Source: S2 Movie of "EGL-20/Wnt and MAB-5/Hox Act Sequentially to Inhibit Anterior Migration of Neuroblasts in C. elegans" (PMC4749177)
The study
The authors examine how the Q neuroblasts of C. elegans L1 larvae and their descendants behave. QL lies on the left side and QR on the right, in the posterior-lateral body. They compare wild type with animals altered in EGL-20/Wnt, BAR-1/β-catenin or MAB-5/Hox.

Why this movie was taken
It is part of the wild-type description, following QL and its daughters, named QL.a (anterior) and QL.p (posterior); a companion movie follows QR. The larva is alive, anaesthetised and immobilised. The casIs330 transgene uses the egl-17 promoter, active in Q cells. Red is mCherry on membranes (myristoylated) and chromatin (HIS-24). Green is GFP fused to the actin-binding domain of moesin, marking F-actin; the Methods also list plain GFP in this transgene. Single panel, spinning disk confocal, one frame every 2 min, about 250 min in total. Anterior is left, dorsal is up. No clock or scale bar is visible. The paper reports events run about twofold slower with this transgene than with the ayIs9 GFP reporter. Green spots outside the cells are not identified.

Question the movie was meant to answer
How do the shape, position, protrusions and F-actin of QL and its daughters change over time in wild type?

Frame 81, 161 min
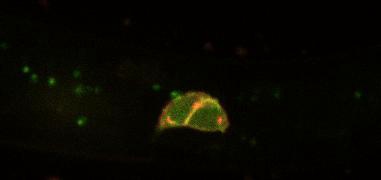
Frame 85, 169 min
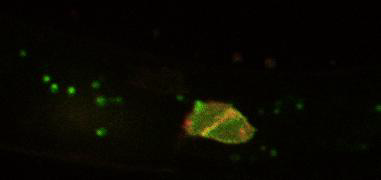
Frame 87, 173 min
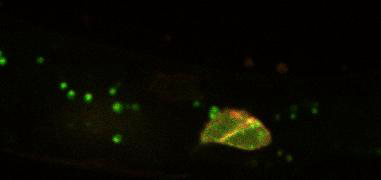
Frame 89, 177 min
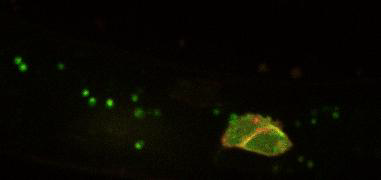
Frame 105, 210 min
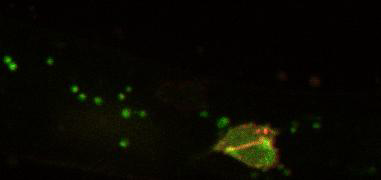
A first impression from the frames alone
QL.a moves posteriorly over a nearly stationary sister, in bouts. The frames show the contact swinging from a steep slant to nearly parallel with the body axis. QL.a goes from in front of QL.p to above it, while QL.p shifts little against nearby GFP-channel spots. A spot that overlay the middle of QL.a's dorsal edge at 69-107 min lies at or beyond its anterior-dorsal margin by 200-250 min, a landmark close to the cell that gives the same result. From other work, QL.a passes over a QL.p that does not migrate. What seems unexplained is that it goes in bouts and keeps its sister contact throughout, so QL.p may be the substrate (inference).

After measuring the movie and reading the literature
A neuroblast slides over its sister cell
In one worm larva, a daughter of a nerve-cell precursor slides backward over its sister, as the authors already reported from this same movie; its apparent stop-and-go is partly a focus effect, and the sister shifts downward rather than standing still.

What could not be tested comes first: there is one QL animal, no z-stack, no seam-cell marker and no ablation of QL.p. Tempo and mechanism therefore stay open.

After the left Q neuroblast divides, its front daughter QL.a moves backward over its sister QL.p. The first reader saw this and added that QL.p hardly moves, that QL.a goes in bouts, and that QL.p may be the substrate.

The basic movement is real in the one pair filmed. With frames registered on spots outside the cells, the contact swings from 54° to 4° between 161 and 222 min, and QL.a's centre moves 28 px toward the tail. The spots are not a perfect frame: they shift by up to 9 px, which leaves 19-25 px against QL.a's nearest neighbours. Focus does not explain the net change, since frames of similar landmark brightness give 69.5° early and 4.6° late. Dorsal and ventral spots keep roughly the same separation, against a roll.

QL.p is stationary only along the body axis. It moves 13 px ventrally, about 10 px more than the landmarks. Some shared rotation of the pair is likely, but the displacements are unequal and the centres draw closer, so QL.a also slides.

The bouts are not established. The clearest step partly reverts in the frame where focus jumps, and an accelerating curve plus a focus term leaves scatter near that of the quiet period. Against this reading, frame-to-frame changes do not follow focus, and part of that step survives a tail-free measurement.

The reader's window also ended too early. After 231 min QL.a slips back about 9 px, with tails excluded and brightness matched. It draws level with QL.p but never passes it.

The companion QR movie shows QR.a leaving forward and separating.

The source paper already reports the event: QL.a migrates over QL.p, QL.p shows no significant migration, and Fig 3B uses this very movie. Fig 4 scores 20 of 20 wild-type QL.a as migrated by 6-7 h, and Fig 5 draws the move. Later papers repeat it as the first of three saltatory steps. I found no test of QL.p as substrate; QL rests on seam cell V5, so contact with QL.p proves nothing.

Verdict: a correct view of a reported event, an unproven claim about tempo and an untested one about mechanism. What remains unreported, in one animal, is QL.p's ventral shift and QL.a's late slip-back.

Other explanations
(1) Larva rolled. Against: the dorsal-to-ventral landmark separation, from a check means, is about 44 px (frames 50-56), 47 (76-81) and 43 (109-113). For: these few px of change, and AP shifts up to 8.8 px, show some tissue deformation. About 0.05 as main cause.
(2) Sisters rotate as one unit. For: the vector between them swings and QL.p goes ventral. Against: centre distance shortens from about 31 to 22 px and displacements are unequal (QL.a 28 px; QL.p 4.5 px AP, 13 px DV). Partial contribution plausible (0.3); sole cause 0.05.
(3) Focus through an oblique contact. For: the frame 98-99 jump. Against: 69.5° versus 4.6° at matched brightness. Explains some steps (0.6), not the net move (0.04). Landmark brightness is only a proxy for focal depth.
(4) True bouts within this migration. For: raw residuals exceed the quiet period, frame-to-frame changes do not follow focus, and tail-free QL.a advances about 8 px between frames 83-94 and 95-98 and keeps it. Against: a smooth course plus focus nearly removes the excess. 0.3. Later work calls the whole migration one saltatory step, which is not the same as several bouts.
(5) QL.p as required substrate: untested; QL sits on seam cell V5, an alternative.

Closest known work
PMC4749177 (opened): nearest; same event, same movie. Left over as new: only QL.p's ventral shift and QL.a's late slip-back, each in 1 animal. PMC12533845 (opened): QL.a migrates over a QL.p that does not migrate, the first of three saltatory steps (protrusion, then cell body); no fine kinetics of this step in the passages read. It also reports mutant animals (25 of 46) where QL.a had not fully passed QL.p before dividing. PMC13581211 (opened): same three-stage scheme. Searches on QL.p ablation or sister as substrate gave nothing relevant, limited to titles and abstracts.

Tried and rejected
Registration on two red dots: capped score gave ties and false jumps; replaced. Watershed split: crashed, then leaked round membranes; replaced by a fitted line. Roll and focus as causes of the net move: rejected. Tail in the mask as cause of the late reversal: rejected, reversal persists tail-free. Multiple bouts: neither established nor excluded. Landmark correlations were modest in places (minimum 0.43), so single-frame positions are uncertain by a few px.

